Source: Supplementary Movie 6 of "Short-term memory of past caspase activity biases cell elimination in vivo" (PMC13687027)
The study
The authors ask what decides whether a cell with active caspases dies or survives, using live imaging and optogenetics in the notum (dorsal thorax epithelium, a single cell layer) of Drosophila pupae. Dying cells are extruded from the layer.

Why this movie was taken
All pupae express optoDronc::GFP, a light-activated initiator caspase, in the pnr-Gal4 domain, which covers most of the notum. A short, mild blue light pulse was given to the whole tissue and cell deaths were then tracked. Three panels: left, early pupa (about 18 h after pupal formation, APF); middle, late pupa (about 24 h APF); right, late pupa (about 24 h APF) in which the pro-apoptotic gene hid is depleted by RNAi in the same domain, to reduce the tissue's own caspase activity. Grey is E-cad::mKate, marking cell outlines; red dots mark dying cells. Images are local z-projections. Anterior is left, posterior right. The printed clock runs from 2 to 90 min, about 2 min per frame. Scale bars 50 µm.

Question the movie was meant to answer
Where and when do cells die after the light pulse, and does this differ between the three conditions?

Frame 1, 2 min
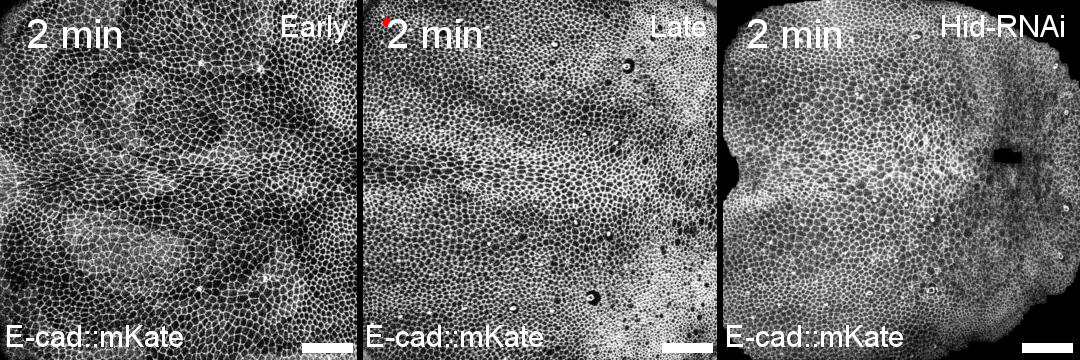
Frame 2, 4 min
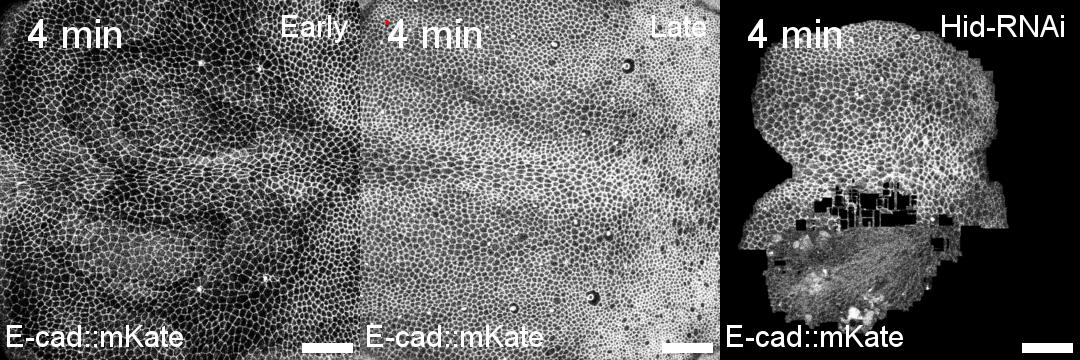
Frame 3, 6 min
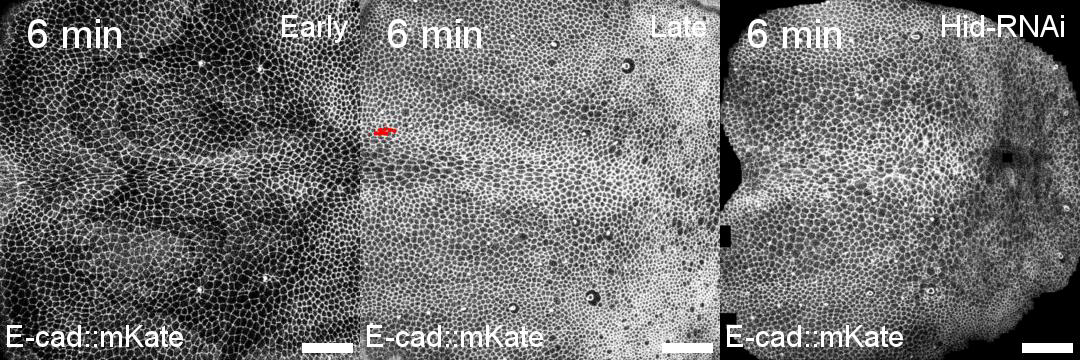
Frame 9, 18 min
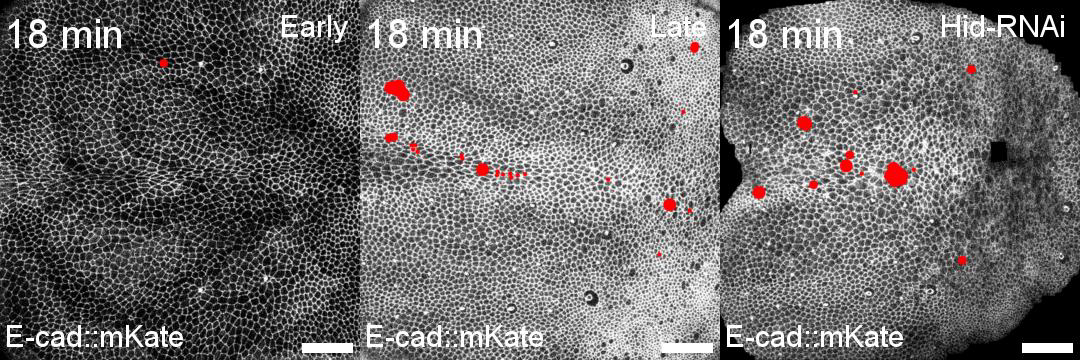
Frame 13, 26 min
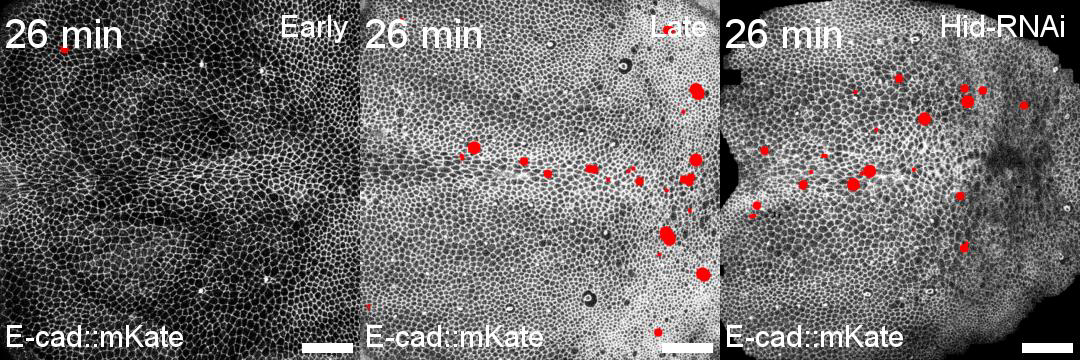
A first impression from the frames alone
A file of touching midline cells dies as a unit, without earlier condensed E-cadherin. Seen: about five adjacent cells are marked together, centred on 14 min, leaving a hazy strip of bright junctions and no hole. My notes found no E-cadherin focus in these cells at 2 min, unlike several other cells of the first wave. Inference: collective extrusion may use a faster, multicellular closure than single extrusion. The cells could share lineage, optoDronc level or mechanical state, and they apparently activated too closely in time for ERK feedback to protect any of them.

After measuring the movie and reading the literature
A row of dying cells blurs before resealing
After a light pulse that switches on a death enzyme, one row of about seven touching cells was marked as dying at the same moment and its outlines looked blurred for roughly ten minutes before sharpening again; only two of five such groups inspected did this, and the cause was not tested.

The tests that would settle the mechanism could not be run: there are no z-stacks, no caspase or ERK sensor in these cells, and opaque dots hide them at 10-18 min. Of five same-frame groups that I inspected, only two blur, both in one pupa.

What is seen is this. In the late pupa about seven touching midline cells, not five, carry death marks that appear, peak (14 min) and vanish together. At 4-8 min their outlines look ordinary, without an E-cadherin focus. At 20 min the left two thirds is a grey haze without resolvable junctions, and the right third is bright. In the hazy part, junction contrast falls from the 23rd-40th percentile of random boxes to the 0.2nd-6.5th at 20-26 min, then returns to the 25th-52nd at 28-32 min. That box was chosen after seeing the haze; the whole strip falls only to the 8th-21st, and a point-centred measure shows almost nothing. By contrast, 6 of 6 evaluable single deaths in the montage have crisp outlines three frames after the marker peak.

'Dies as a unit' is not shown. Marks were placed by hand at closure, so the shared frame may be a convention. Same-frame neighbours exceed chance only suggestively in this panel (3 against 0.96, p = 0.07), and most clearly in the unlit control of Movie 3 (3 against 0.42, p = 0.009). Same-time marking therefore does not depend on the light pulse. 'Faster closure' is not supported either: closing speed is hidden, and what can be seen is late resharpening.

Repeats are mixed. A second anterior group looks hazy, but its contrast was already low beforehand; a third seals cleanly, as do both groups inspected in Movie 3. Strong activation in Movie 4 gives a similar look on a large scale, midline contrast falling from 40 to 23 by 22 min. Shared junction loss during near-simultaneous apoptosis is thus the best explanation (about 55%), with a projection fault the main rival for the haze (about 25%).

The source paper pools these deaths into maps; the passages I read do not describe the row, but they mention ERK protection and tissue rupture upon mass death. Its main figures were not available as images. The nearest paper opened reports clustered death in larval abdomen; Valon 2021, probably closer, could not be opened. What remains new is one blurred row in one pupa. Priming, lineage and ERK failure are untested.

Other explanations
1. Marking artefact: dots were placed by hand at closure coordinates; unresolved closures may have been given one frame. About 50% that true times differ. The excess in the unlit control (p = 0.009) strengthens this rival for the synchrony, or means that spontaneous grouping occurs too. It does not explain the haze.
2. Projection or local fold artefact (local z-projection): about 25%. For: no z-stack; hazy and clean groups coexist; whole-field contrast shifts do occur near 54 and 82 min. Against: haze lies where cells were marked, persists over several frames and is bordered by sharp junctions.
3. Local damage: about 5%. Against: no dark hole seen; not formally excluded.
4. Chance overlap of independent deaths: late panel same-frame pairs closer than 10 um 3 against 0.96, p = 0.07; within one frame 5 against 2.59, p = 0.11. Not rejected; merged dots count as one, so the test is weak. Movie 3 lit: 2 against 0.43, p = 0.07.
5. ERK protection outrun: not testable here. Pairs 2-10 frames apart 9 against 13.8, p = 0.07 low, in the late panel only; Movie 3 and hid-RNAi show no such deficit (p = 0.50, 0.81, 0.25).

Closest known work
Nearest paper opened: PMC11472926 (Yuswan et al. 2024): clusters of 3 or more larval epidermal cells die near-simultaneously when ERK pulses fade. Same: clustered epithelial death in Drosophila. Different: larval abdomen, developmental trigger. Left as new: only that one such row, in one notum under a mild light pulse, looked blurred afterwards. 
PMC8221813 (Valon et al. 2021): tried, not in the open collection, not read. From established knowledge, untested here: same tissue and optogenetic approach, death of clusters of at least three cells impairs sealing. If so, little is left as new. 
PMC9233712 (Villars et al. 2022; opened): optoDronc single extrusions; no groups in the passages read. 
PMC10323232 (DeXtrusion; opened): method paper. 
PMC10108703 (abstract only): EGFR loss and extrusion cascades in embryos. 
PMC13687027: source paper (opened).

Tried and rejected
Apical area by watershed: fails its positive control. Point-centred sharpness: almost null for this row; replaced by strip-sized boxes, with Movie 4 as a visible positive control; the replacement box was chosen after viewing. Raw mean and sd in boxes: small dip, confounded by frame contrast. Onset permutation: inconclusive in the late panel, strongest in the unlit control. Kymograph: dots hide key frames. Two scripts failed. Searches for Valon 2021 did not return it, and direct reading was refused.

